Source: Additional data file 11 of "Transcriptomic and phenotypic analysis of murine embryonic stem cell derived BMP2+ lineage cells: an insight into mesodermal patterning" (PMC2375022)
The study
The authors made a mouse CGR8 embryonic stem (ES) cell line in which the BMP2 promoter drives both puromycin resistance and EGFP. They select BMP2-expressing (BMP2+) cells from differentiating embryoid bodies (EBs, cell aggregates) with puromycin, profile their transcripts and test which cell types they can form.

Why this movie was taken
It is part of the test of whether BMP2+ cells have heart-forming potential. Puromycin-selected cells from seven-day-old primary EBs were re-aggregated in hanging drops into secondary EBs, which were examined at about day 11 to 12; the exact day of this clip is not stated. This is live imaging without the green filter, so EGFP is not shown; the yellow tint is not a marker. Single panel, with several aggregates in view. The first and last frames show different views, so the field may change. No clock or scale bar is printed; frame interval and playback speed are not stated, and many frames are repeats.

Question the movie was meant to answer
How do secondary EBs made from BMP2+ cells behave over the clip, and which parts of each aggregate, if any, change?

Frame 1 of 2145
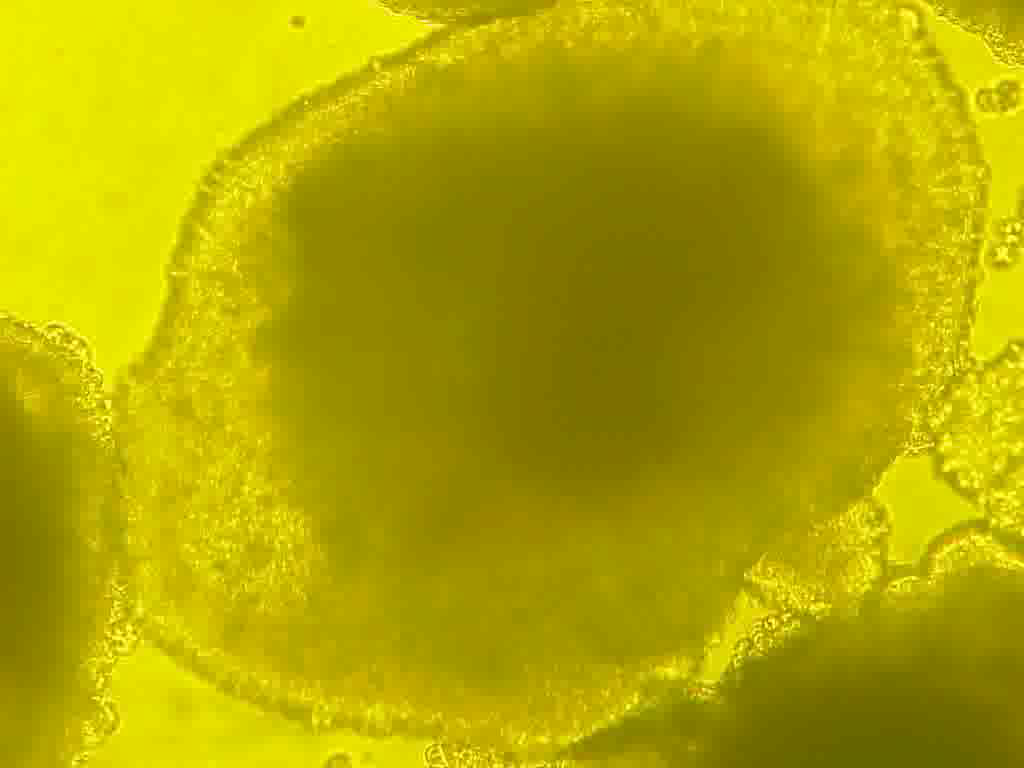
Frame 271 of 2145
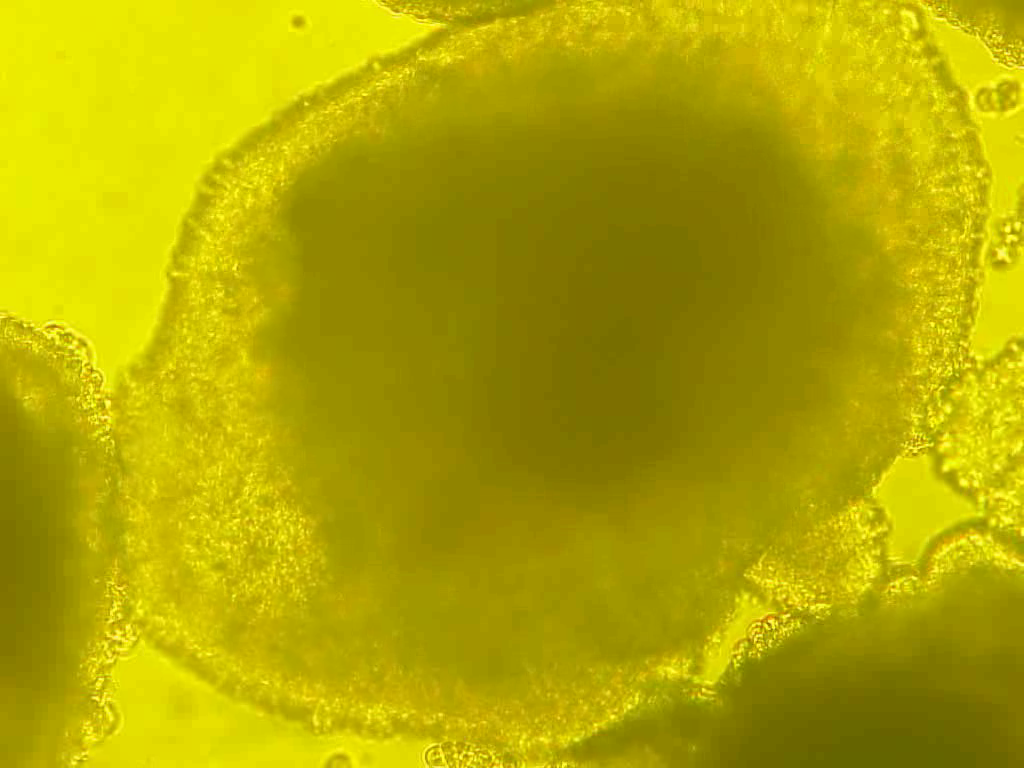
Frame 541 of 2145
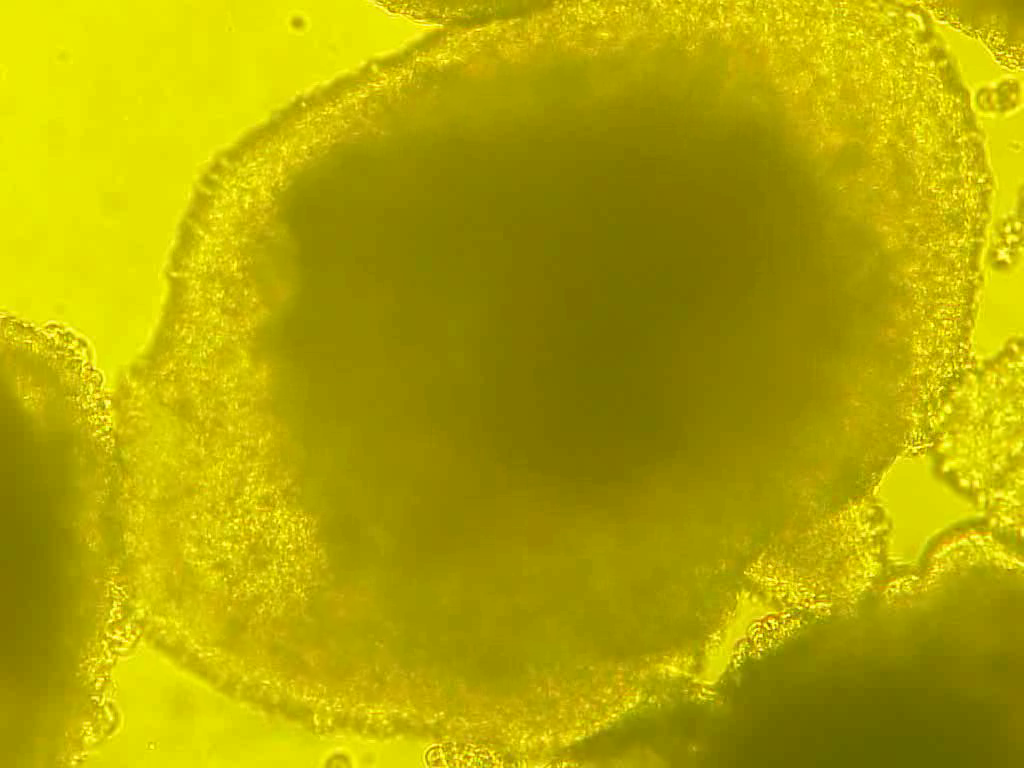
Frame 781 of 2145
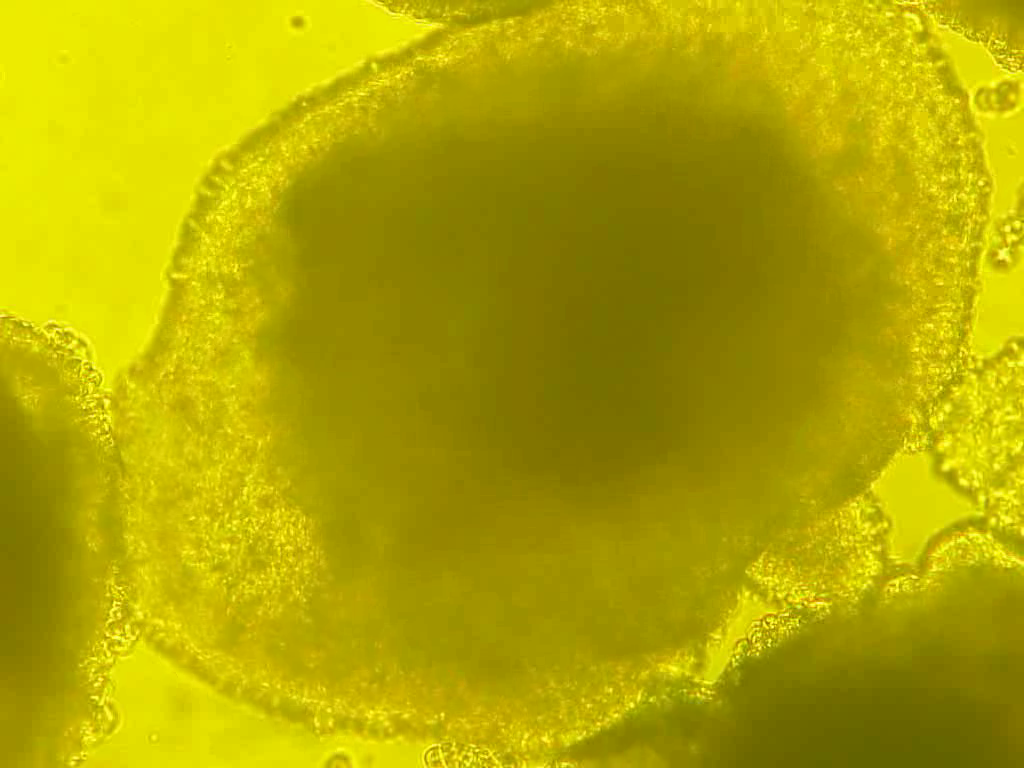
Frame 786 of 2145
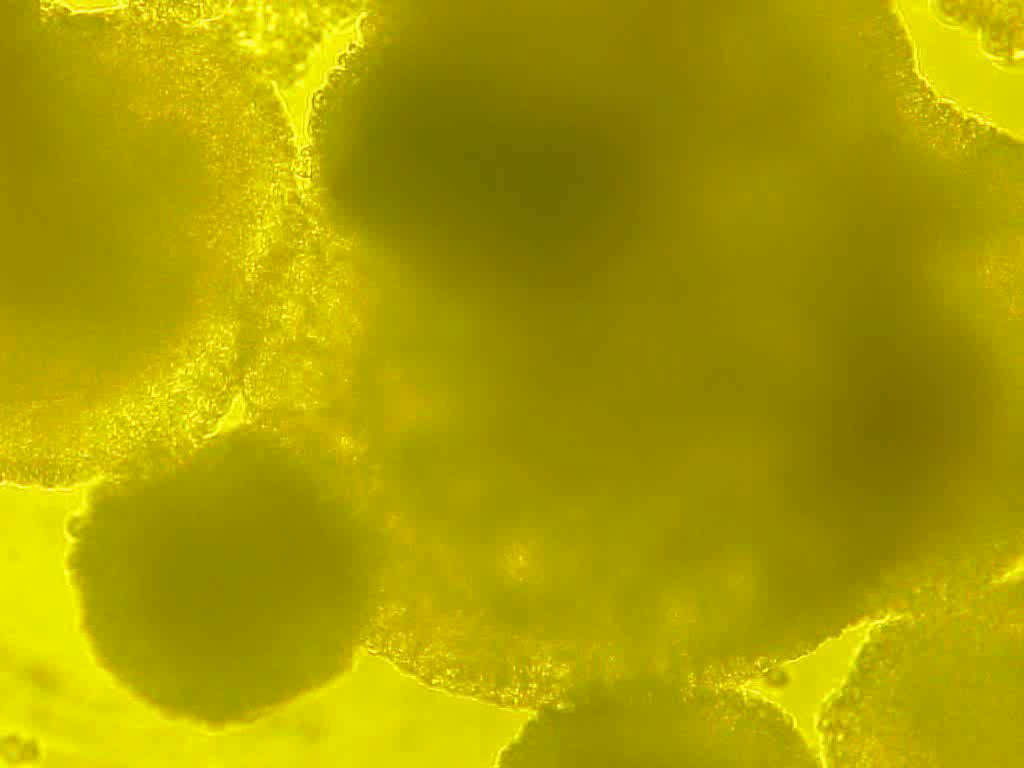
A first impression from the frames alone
Two opposite flanks contract in a fixed order on every beat, with a delay of about a fifth of a cycle. Seen, per the notes: the open-medium flank draws in by about 0.3% of body width about four frames before the main pull of about 1% on the other side, out of a period of about 19.5 frames. This repeats over roughly 40 beats. Established: independent pacemakers would drift apart, whereas conducted or stretch-coupled muscle keeps a fixed lag. Inference: a pacemaking region may lie near the weaker, earlier flank and drive a stronger, later patch through slow conduction, much as a small pacemaker drives a larger working muscle. Alternatives are stretch-triggered firing of the second patch, or one muscle with a two-phase contraction. A fixed, long fractional delay within one body is not mentioned in the background.

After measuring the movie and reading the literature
Two beating patches, same order, shrinking delay
In one beating ball of mouse stem-cell-derived tissue, a weak patch on one side squeezes before a strong patch on the other in all averaged stretches of a roughly 40-beat clip, but the delay shrinks by about a third, and the clip cannot show whether one patch drives the other.

What cannot be tested comes first: no clip here can show whether one patch drives the other. That needs calcium or voltage imaging, a contraction blocker, or a longer recording. The evidence is one aggregate.

Within it, two patches of muscle contract apart. Folding the clip at its 19.5-frame period shows a quiet interval, a small movement on the left, then a stronger pull on the upper right: 2-3 pixels, about 0.3% of the body, against about 11 pixels, 1.3%. Empty medium and neighbours are nearly still. The order holds in 9 of 9 overlapping windows and 3 of 3 separate parts of the clip; single beats are sampled too coarsely to claim 'every beat'.

The early movement is a local contraction. A small area inside the upper-left rim shrinks about 4% while the right flank is slightly stretched; the right flank then shrinks 6-7%. That argues against passive bulging. The authors' Figure 5c puts arrows on contractile areas at both places and on the top rim, but the text passages read give no order or delay.

The fixed delay fails. The lag falls from about 6.3 to 4.3 frames, 0.33 to 0.22 of a cycle. Intervals for the first and middle parts do not overlap, though the middle and last do not differ. None of 500 sample shuffles reached the observed change, but they do not model slow drift, and a second fitting method gave a smaller, noisier change.

This weakens the reader's argument that a fixed lag excludes independent pacemakers. Two unconnected pacemakers 0.3% apart would slide much like this. Several results lean that way: the early site had the longer period in 6 of 7 windows, beat-to-beat timing did not correlate (r = 0.09), and the early part of the second clip gave a discordant lag. For coupling stand the close rates, the shared late slowing and the same order later in the second clip of this body. I put coupling of any kind at 55%. Delayed conduction from the left is its simplest form; stretch triggering or a right-to-left trigger remains possible.

There is no independent repeat: the control and the other fields gave no regular beat by the coarser measurement.

Foci sharing one rate with delayed phases are known in cultured heart cells (PMC5583397), and ordered two-region activation in mouse heart organoids (PMC7471119). What is left as new is a delay that shortens during one recording of one aggregate.

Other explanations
(a) Two independent pacemakers at nearly equal rates. For: the lag slides about 2 frames over about 31 beats, i.e. about 0.3% rate difference; early period longer in 6 of 7 windows; no beat-to-beat correlation. Against: such a close match is a coincidence, and both slow together late. About 40%; not excluded.
(b) Stretch-triggered firing of the right patch. For: the right flank is stretched about 0.7% just before it contracts. Against: the stretch is small. About 12%; untested.
(c) Reversed direction: the right patch triggers the left one in the next cycle after 0.67-0.78 of a cycle. Against: a quiet plateau separates them. About 10%; cyclic timing cannot exclude it.
(d) One muscle with a two-phase contraction. Against: opposite foci, changing lag. About 5%.
(e) Passive bulge from the main contraction. Against: the early patch shrinks 4% before the right side contracts. Under 3%.
(f) Pull from neighbours, drift, focus or codec. Against: still background and neighbours, same sequence in a second file. Under 3%.
Percentages are judgements; (b) and (c) are forms of coupling.

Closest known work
NEAREST: PMC5583397 (opened): optical-flow convergence maps of human iPSC heart-cell cultures; several contractile centres beat at one frequency with progressively delayed phases, and become synchronous days later. Same: several foci, one rate, a delay, same method. Differs: flat human culture; synchronisation over days.
PMC7471119 (opened): mouse ES-derived heart organoids; voltage mapping shows an atrium-like region firing before a ventricle-like one 'with substantial conduction delay' (two components in 13 of 22). Same: mouse ES-cell aggregate, ordered two-region activation. Differs: voltage measured, specialised culture; no lag drift in the passages read.
PMC4710702 (opened): regional calcium synchrony in iPSC clusters; timing between two foci not found in the passages read.
LEFT AS NEW: only the ordered pair in this one aggregate and a lag that shortens by about 30% within one recording.
Abstract only: PMC3123623, PMC8178324, PMC8313529, PMC5929561.

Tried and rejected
Block-wise least-squares shifts worked for the period but were noisy in the blurred core; replaced by dense optical flow. A piecewise timing fit mixed early and late waveforms and gave a smaller, noisier lag change. Single-beat fits were too coarse; their r = 0.09 gives no support for coupling. One control/other-field run gave no output and was repeated more coarsely. Flow in dark out-of-focus cores was ignored. S12 frames 0-28 gave lags inconsistent with frames 158-189 and fitted worse; if real, they favour weak or no locking.

